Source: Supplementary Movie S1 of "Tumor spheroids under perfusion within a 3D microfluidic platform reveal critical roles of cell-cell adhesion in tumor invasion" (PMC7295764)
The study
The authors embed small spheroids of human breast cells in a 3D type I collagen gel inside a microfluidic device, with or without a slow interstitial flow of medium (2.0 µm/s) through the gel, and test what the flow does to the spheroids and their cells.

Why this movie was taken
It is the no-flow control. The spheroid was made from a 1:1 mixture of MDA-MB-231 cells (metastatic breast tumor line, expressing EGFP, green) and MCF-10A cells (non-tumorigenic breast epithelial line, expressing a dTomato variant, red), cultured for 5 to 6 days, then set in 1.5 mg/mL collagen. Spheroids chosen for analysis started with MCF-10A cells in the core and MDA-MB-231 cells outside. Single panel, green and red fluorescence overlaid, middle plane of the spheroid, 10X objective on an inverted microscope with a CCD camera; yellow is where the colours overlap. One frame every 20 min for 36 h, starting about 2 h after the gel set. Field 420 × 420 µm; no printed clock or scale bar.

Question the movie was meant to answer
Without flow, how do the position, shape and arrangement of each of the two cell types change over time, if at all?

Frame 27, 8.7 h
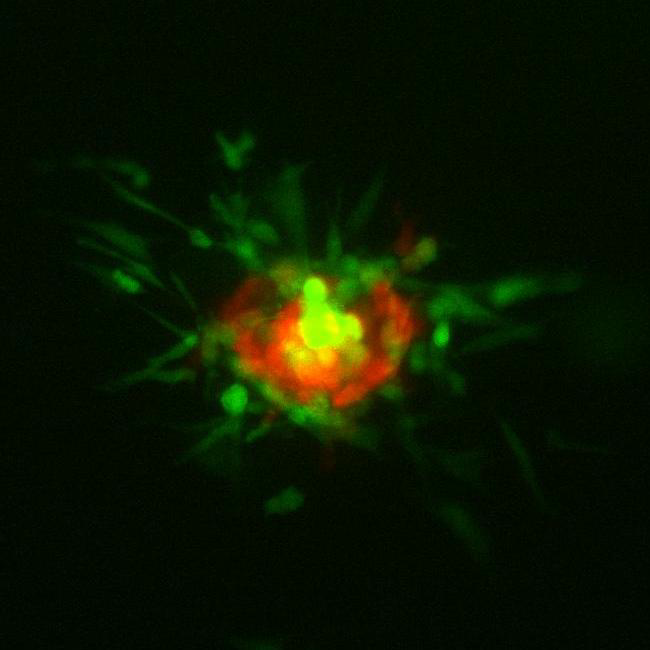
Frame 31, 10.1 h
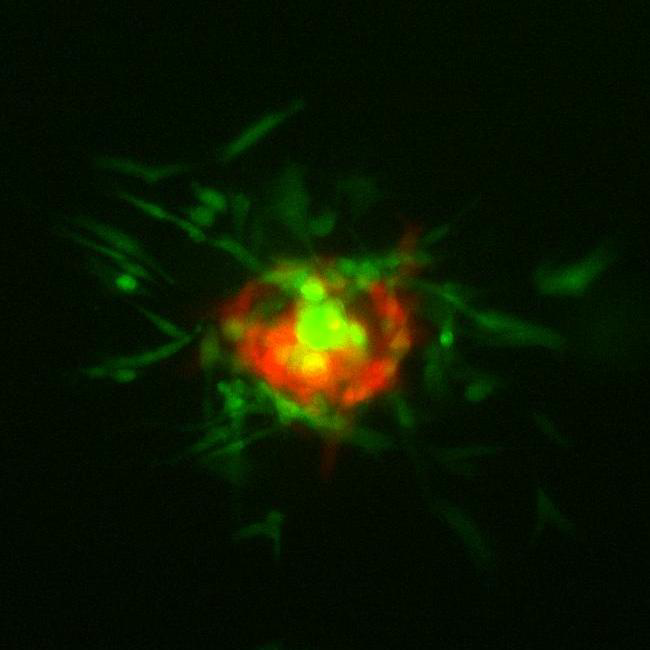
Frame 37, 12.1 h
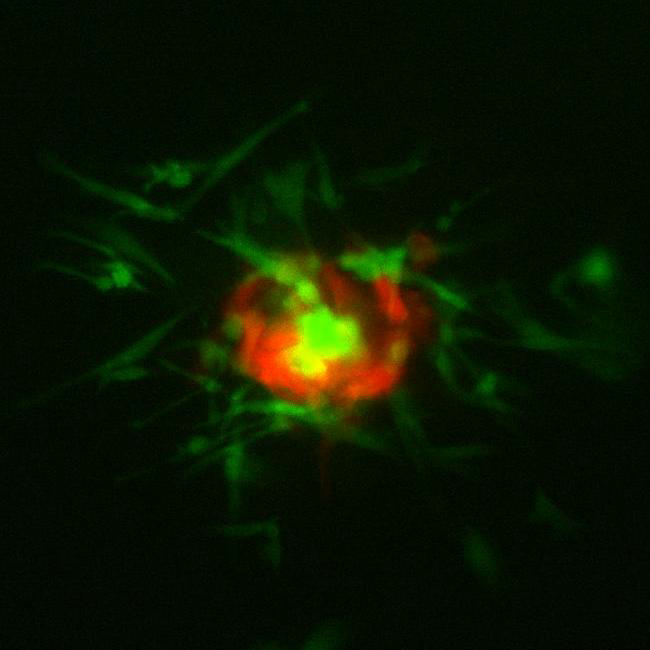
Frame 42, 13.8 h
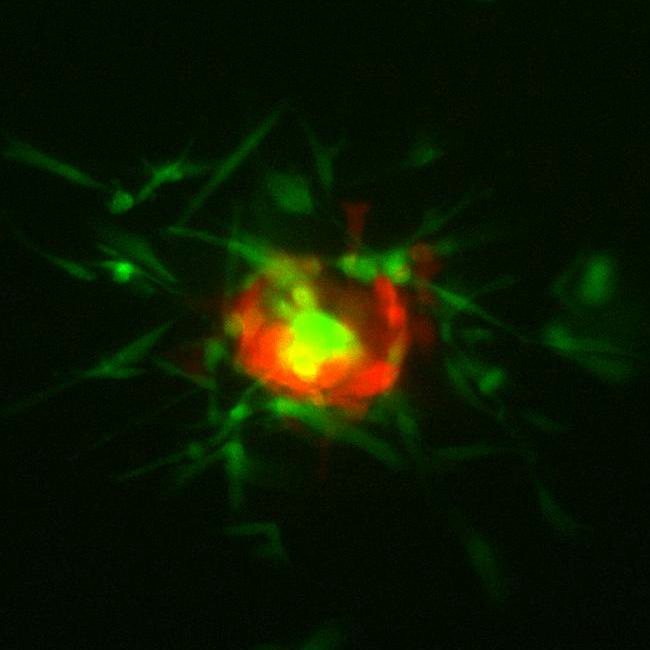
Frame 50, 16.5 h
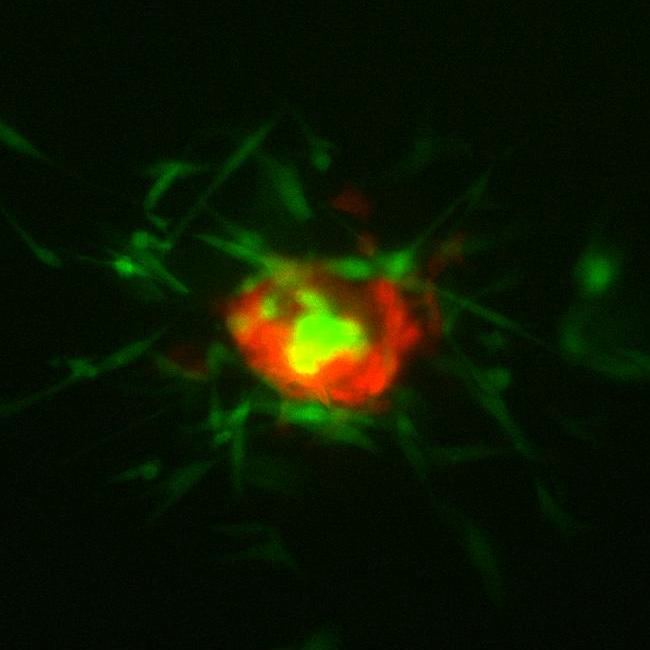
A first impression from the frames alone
MCF-10A cells send a second projection along apparently the same path about 20 h after the first withdrew. Seen: a thin dTomato projection leaves the lower margin from about 8.7 to 14 h and is gone by about 16.5 h. Another appears from about 28-30 h and reaches a similar distance by 32.6 h. In the contact sheets, its position along the margin, its direction and its reach match the first to within about a cell width. The notes treat these as two unrelated spikes. Established elsewhere: cells remodel collagen permanently by proteolysis and fibre alignment, and other cells can use the resulting tracks. Inference: the first MCF-10A projection, or an MDA-MB-231 cell that passed there, left a path in the matrix that later guided epithelial cells. The MDA-MB-231 strand now crossing beside it could instead be the guide, or the core may have a fixed weak point there.

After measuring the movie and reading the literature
Epithelial spike fades to stub, then regrows
In one spheroid, a thin spike of normal breast cells entered the collagen where a cancer cell had just passed, shrank to a dim stub instead of vanishing, and about half a day later grew out again along the same line.

First, what this movie cannot show. Collagen was not imaged, there is one focal plane, and there is one site with one regrowth in one spheroid. Whether a path in the matrix guided cells is therefore untested.

What is seen is narrower than the first reader's account. A thin MCF-10A projection leaves the lower margin at 8.7-14.5 h and a bright one is there again from 29 h. Beyond the margin the two lie within 0-5 µm of each other and reach a similar distance. That part of the observation holds.

The claimed 20 h absence does not. Compared with 11 control positions, the inner part of the site stays above all of them in every window from frame 27 to the end, though for about 3 h (frames 78-86) it is weak and broad. The middle part is detectable to frame 77, lost at 78-84 and weak until 96. The outer part did go: apart from a partial re-extension at 18-20 h it is undetectable for most of the time from 16.5 h, including most of the 12 h before frame 96. So the spike shortened to a dim stub, or left focus, and later regrew. The stub is not a stale compressed image, since its pixels change in every frame.

The second bright arm is not simply the first one again. It leaves the core about 13 µm to the right at 17-29°, meets the old line and straightens along it.

One MDA-MB-231 cell travelled down the same line at frames 15-20, before red entered at frame 26. This fits a leader, but green cells had already crossed 23-51% of the lower sector, and the red projection did not follow the leader's turn. The outer line stayed in place while the core shifted 6-12 µm, which mildly favours a site fixed in the gel; the two shift estimates disagree and stage drift is only loosely bounded. Plain extension and retraction remains the main rival.

There is no repeat in 0 of 4 other movies, of which only S5 could have shown one, and its compression is heavy.

The source paper's five figures, the passages found by keyword and the supplement captions do not report it; the supplement images could not be displayed. The nearest paper I opened, PMC5301232, already describes malignant leaders, microtracks and transient MCF-10A protrusions; PMC8115695 describes back-and-forth motion preparing a collagen path. What is left is one anecdotal case of a known kind.

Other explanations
1. Ordinary extension and retraction, or movement in and out of the focal plane, of the same cell or cells, with no matrix memory (about 20%). For: stub persists, partial re-extension at 18-20 h. Against: the second arm's different base and angle.
2. The reader's idea, an empty path reused much later (about 10%). For: outer rows undetectable for most of ~12 h, middle rows undetectable at 78-84. Against: inner rows stay above all 11 controls, so the path was not shown to be empty; collagen unseen.
3. A lasting gap in the MDA-MB-231 layer, or guidance by the green strand at row ~435 (about 10%). For: both arms emerge among green cells and cross it. Against: the strand runs across, not along, the projection.
4. Coincidence (about 5%). Not excluded with n = 1; it is the only resolved red site between about 45° and 150°, but the sector was chosen after seeing it.
5. Bleed-through or compression artefact: unlikely for the bright episodes; compression does blur the shape of the dim stub. Part of the inner-row signal may be the stump near the margin rather than a projection.

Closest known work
Nearest opened: PMC5301232 (passages). Same: MCF-10A in collagen; states that malignant cells lead non-invasive epithelial cells in and that proteolysis leaves microtracks; shows transient thin MCF-10A protrusions in 1.5 mg/mL collagen under MMP inhibition. Differs: no fading and regrowth at one site followed over a day. What is left as new: a single example of that.
PMC8115695 (passages): mammary organoid branches move back and forth and plastically form a collagen cage that guides further elongation. Differs: primary organoids, no tumour cells.
PMC8257581 (passages): cells follow long-lived footprints on 1D/2D patterns. Differs: not 3D collagen.
PMC3646083 (Carey 2013, malignant cells leading epithelial cells in a mixed spheroid): not in the open collection, known only by title and citation; it may already contain such cases.
PMC4499882: search hit, not opened.

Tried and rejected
My earlier statement of only a 2-2.7 h gap along the whole projection: withdrawn, because it holds only for inner rows; outer rows were lost for most of ~12 h. Noise estimate from fits alone: replaced by 11 control sites. Polar kymographs for reuse statistics: tracks saturate and fragment, so no statistic. S5 return at 147-150°: rejected. Stage registration on green objects: they move. Leader match as strong evidence: rejected. Searches for reuse or re-extension: no closer case.

